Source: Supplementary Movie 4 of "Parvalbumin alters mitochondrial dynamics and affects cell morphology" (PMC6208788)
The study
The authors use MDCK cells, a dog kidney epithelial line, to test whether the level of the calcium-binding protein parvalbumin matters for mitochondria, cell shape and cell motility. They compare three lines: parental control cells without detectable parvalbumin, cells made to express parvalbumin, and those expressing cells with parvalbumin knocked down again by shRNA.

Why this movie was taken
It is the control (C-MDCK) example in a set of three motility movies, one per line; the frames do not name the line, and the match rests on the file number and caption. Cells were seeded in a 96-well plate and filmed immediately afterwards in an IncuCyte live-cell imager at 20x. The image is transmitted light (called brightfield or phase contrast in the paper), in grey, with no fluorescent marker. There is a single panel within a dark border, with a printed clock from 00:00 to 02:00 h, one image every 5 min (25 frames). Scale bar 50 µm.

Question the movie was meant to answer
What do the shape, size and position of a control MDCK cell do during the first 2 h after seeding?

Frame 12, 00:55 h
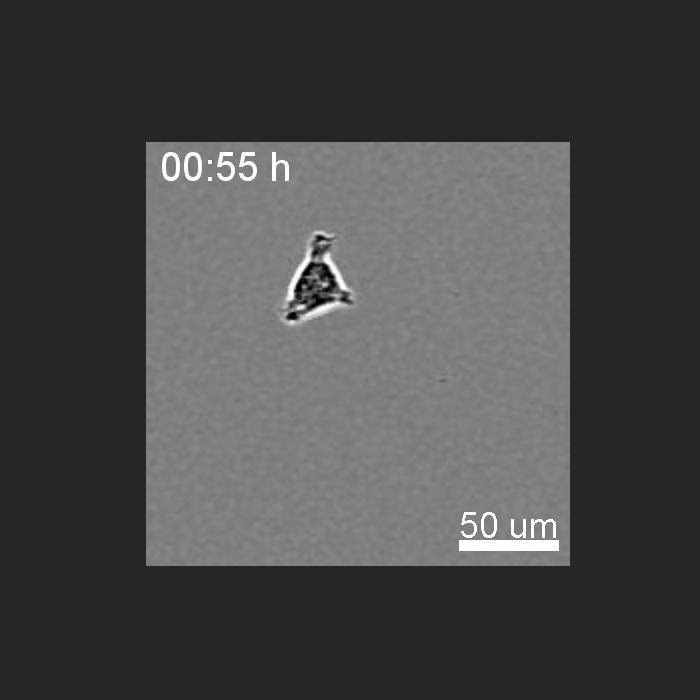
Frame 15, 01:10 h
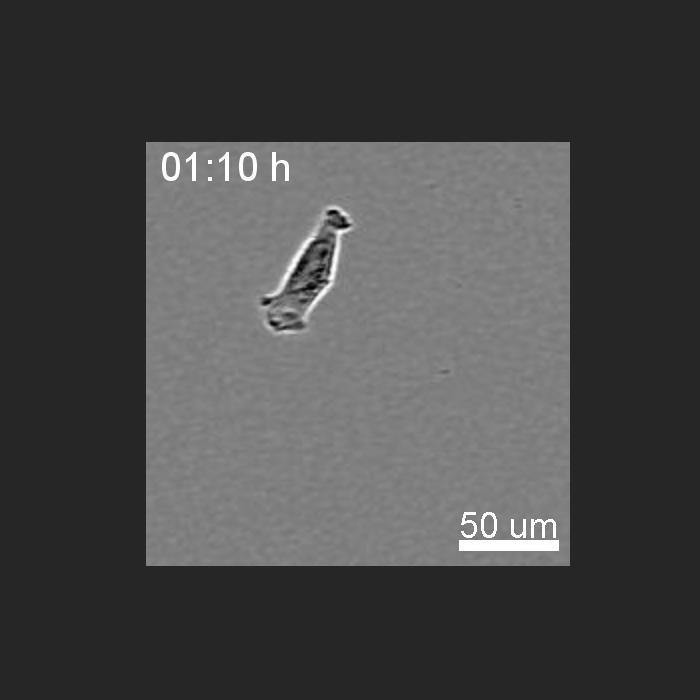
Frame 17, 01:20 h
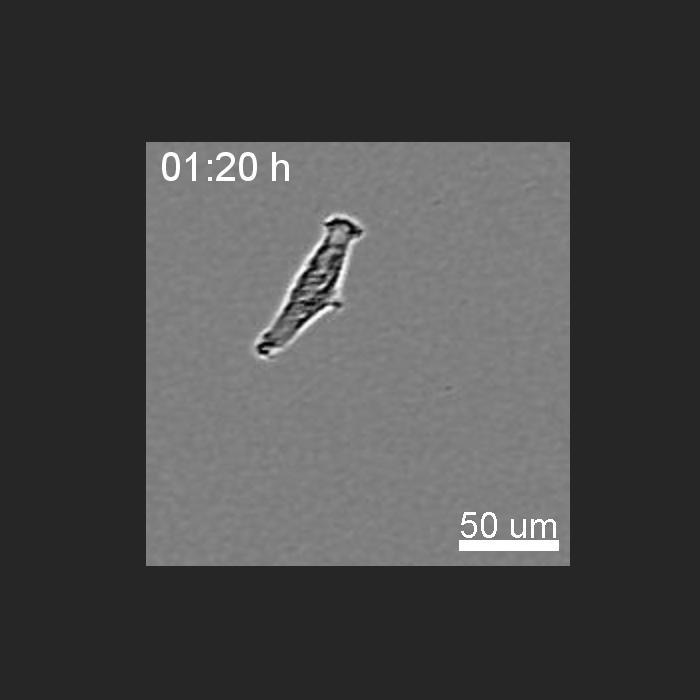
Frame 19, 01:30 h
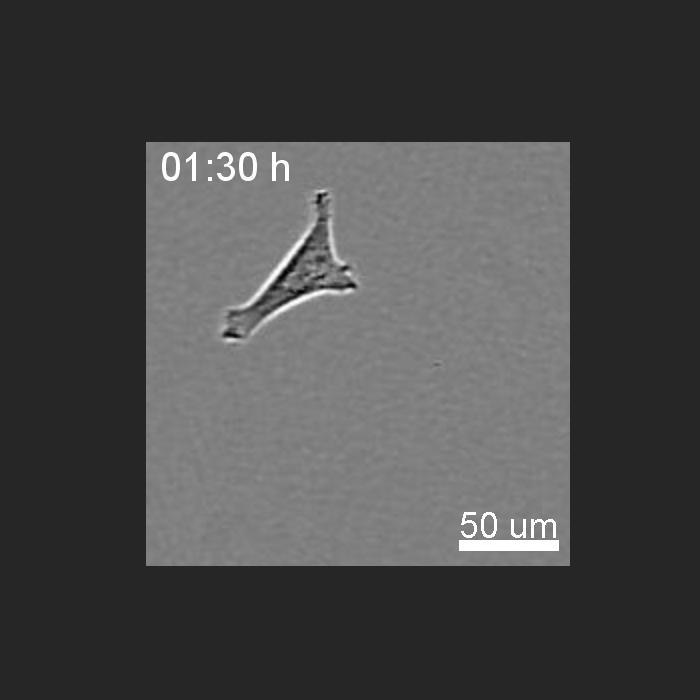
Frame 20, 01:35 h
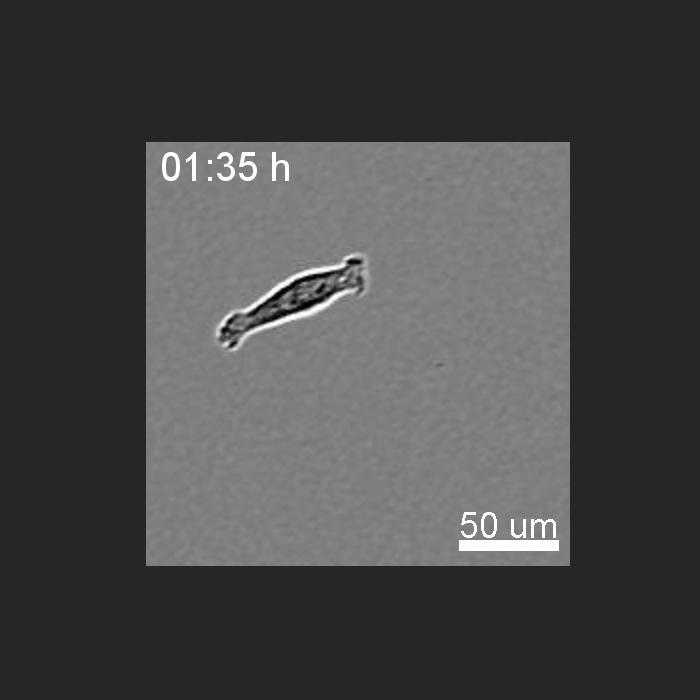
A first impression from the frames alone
The regrown flank foot appears to return to the same patch of plastic as the lost paddle. Seen: the paddle is out at 01:00 to 01:05, gone by 01:10, and a foot grows from that flank from 01:20. By eye against the fixed speck, the foot tip at 01:30 to 01:35 lies within roughly 5 µm of the paddle's old tip. The notes record regrowth from the same flank, not return to the same site. A looser parallel follows: the flank cleared by 01:50 ruffles at 01:55, and its lamella at 02:00 ends within very roughly 15 µm of the lost corner. Known: migrating cells can leave membrane, integrins and matrix behind. Inference: such residue may act as an adhesive footprint, so the memory could lie on the plastic as well as in the cell. Since the body hardly moves in between, limited reach or chance could give the same result.

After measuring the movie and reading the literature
A kidney cell re-extends a foot nearby
A crawling kidney cell pulled in a side foot and 10–20 minutes later grew another whose tip briefly came within 6–7 micrometres of the old spot and then slid away, a near-return seen once, and new feet in this and two sister movies did not land on old sites significantly more often than chance.

What cannot be tested comes first: whether the plastic carries a mark needs labelled matrix and many control cells on plain and conditioned plastic. Here there is one event in one control cell, plus two cells of other lines.

The event is real in outline. The cell holds a paddle on its right flank at 01:00–01:05, withdraws it by 01:10 and grows a foot on that flank from 01:20. The image jumps by up to 13 µm, so I registered it on a clear speck, with two fainter marks confirming a rigid substrate in several frames. The foot tip approaches the old paddle tip: 20 µm away at 01:20, 11 at 01:25, 6–7 at 01:30. It then leaves, 16 µm at 01:35 and 20 at 01:40. At 01:35 only the cell's broad edge is within about 3 µm. The vacated patch is covered from 0% to 70% and then 47%. This is a pass near the site, not a settled return.

Is it more than chance? At fixed length, the foot would come this close in 3% of all free directions, or 6–9% of directions on that flank, and the event was chosen because it looked close. Counting all new tips, returns within 7 µm of an abandoned site were 3 of 17 here (1.4 expected, p 0.15), 20 of 35 in MOESM5 (23.1 expected) and 6 of 49 in MOESM6 (8.5 expected). The control cell leans towards return; the others do not. With events sharing sites and one cell per line, power is low.

For a footprint, further obstacles appear. The cell body had already covered about 70% of the patch at 00:40–00:50, so a paddle mark cannot be separated from a body mark. No residue is visible, although a blob between a quarter and half of the speck's strength was borderline to detectable; protein would not be seen.

I also tested the idea that the cell kept a corner from which the foot regrew. A blunt corner at 01:10 lies about 4 µm from the later foot, but none is measurable at 01:15. That explanation is therefore possible, not shown. The simplest account is re-protrusion into the free flank within limited reach (about 60%).

The source paper reports speed, distance and shape, not the return of protrusions. Footprint memory is established in MDCK cells for whole-cell paths (PMC8257581), and protrusion memory carried by the cell was modelled in Dictyostelium (PMC3310873). Only a single-protrusion version would be new, and this movie does not demonstrate it.

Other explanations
1) The cell keeps a protrusion-prone site on its flank (about 22%). For: a blunt corner (about 150°) at 01:10 lies 3.7–3.9 µm from where the foot appears at 01:20. Against: that corner is no sharper than many other outline points, and at 01:15 no corner is found there (nearest about 167°, 9 µm away, or none). An earlier first-draft claim that the corner persists is withdrawn. Precedent in Dictyostelium: PMC3310873.
2) Adhesive footprint on the plastic (about 13%). For: MDCK cells leave fibronectin/laminin footprints and favour visited ground (PMC8257581); lean in the control cell. Against: the tip does not stay; no excess in the other 2 movies; the body had already covered about 70% of the patch at 00:40–00:50, so a paddle-specific mark cannot be separated; no visible residue (p 0.26, 0.31, 0.58), while an injected blob at a quarter of speck strength gave p 0.035–0.054 and at half 0.02–0.03. Deposited protein would be invisible.
3) Registration or segmentation artefact (about 5%). Against: specks move rigidly and outlines overlay well.

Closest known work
Nearest: PMC8257581 (opened by passages): isolated MDCK cells leave fibronectin/laminin footprints that bias them to previously visited areas on fibronectin lines and coated 2D surfaces. Same: cell type and the idea of memory on the substrate. Differs: whole-cell paths over hours with conditioned-substrate controls. What would be new here is only a single protrusion's return within 20 min, and that is not demonstrated.
PMC3310873 (opened by passages): Dictyostelium cortex memory of earlier pseudopods; memory in the cell, about 10 s protrusions.
PMC10431708 (abstract only): fibroblast tracks anchored through beta5 integrin guide cancer cells.
PMC3914813 (abstract only): lamellipodia repeatedly appear and retract; no site-return claim in the abstract.

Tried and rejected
Background-noise correlation gave no clear peak in the main movie; specks were used. First segmentation caught the scale bar and was redone. A visited-versus-unvisited coverage test with time reversal gave -0.003 (main), +0.083 (MOESM5) and -0.053 (MOESM6), equal forward and reversed; but simulated cells with built-in bias also gave no forward-reverse difference, so it has no power and is not used. Positive controls first crashed. A retained flank corner was proposed as main cause in the first draft and demoted after measurement: the first corner measure picked the neck at 01:10, and the restricted one found no corner at 01:15. Frames 1–8 and 24 could not be registered; MOESM6 was scored only over its first 21 frames. Outlines in MOESM6 are rougher because its lamellae are faint.

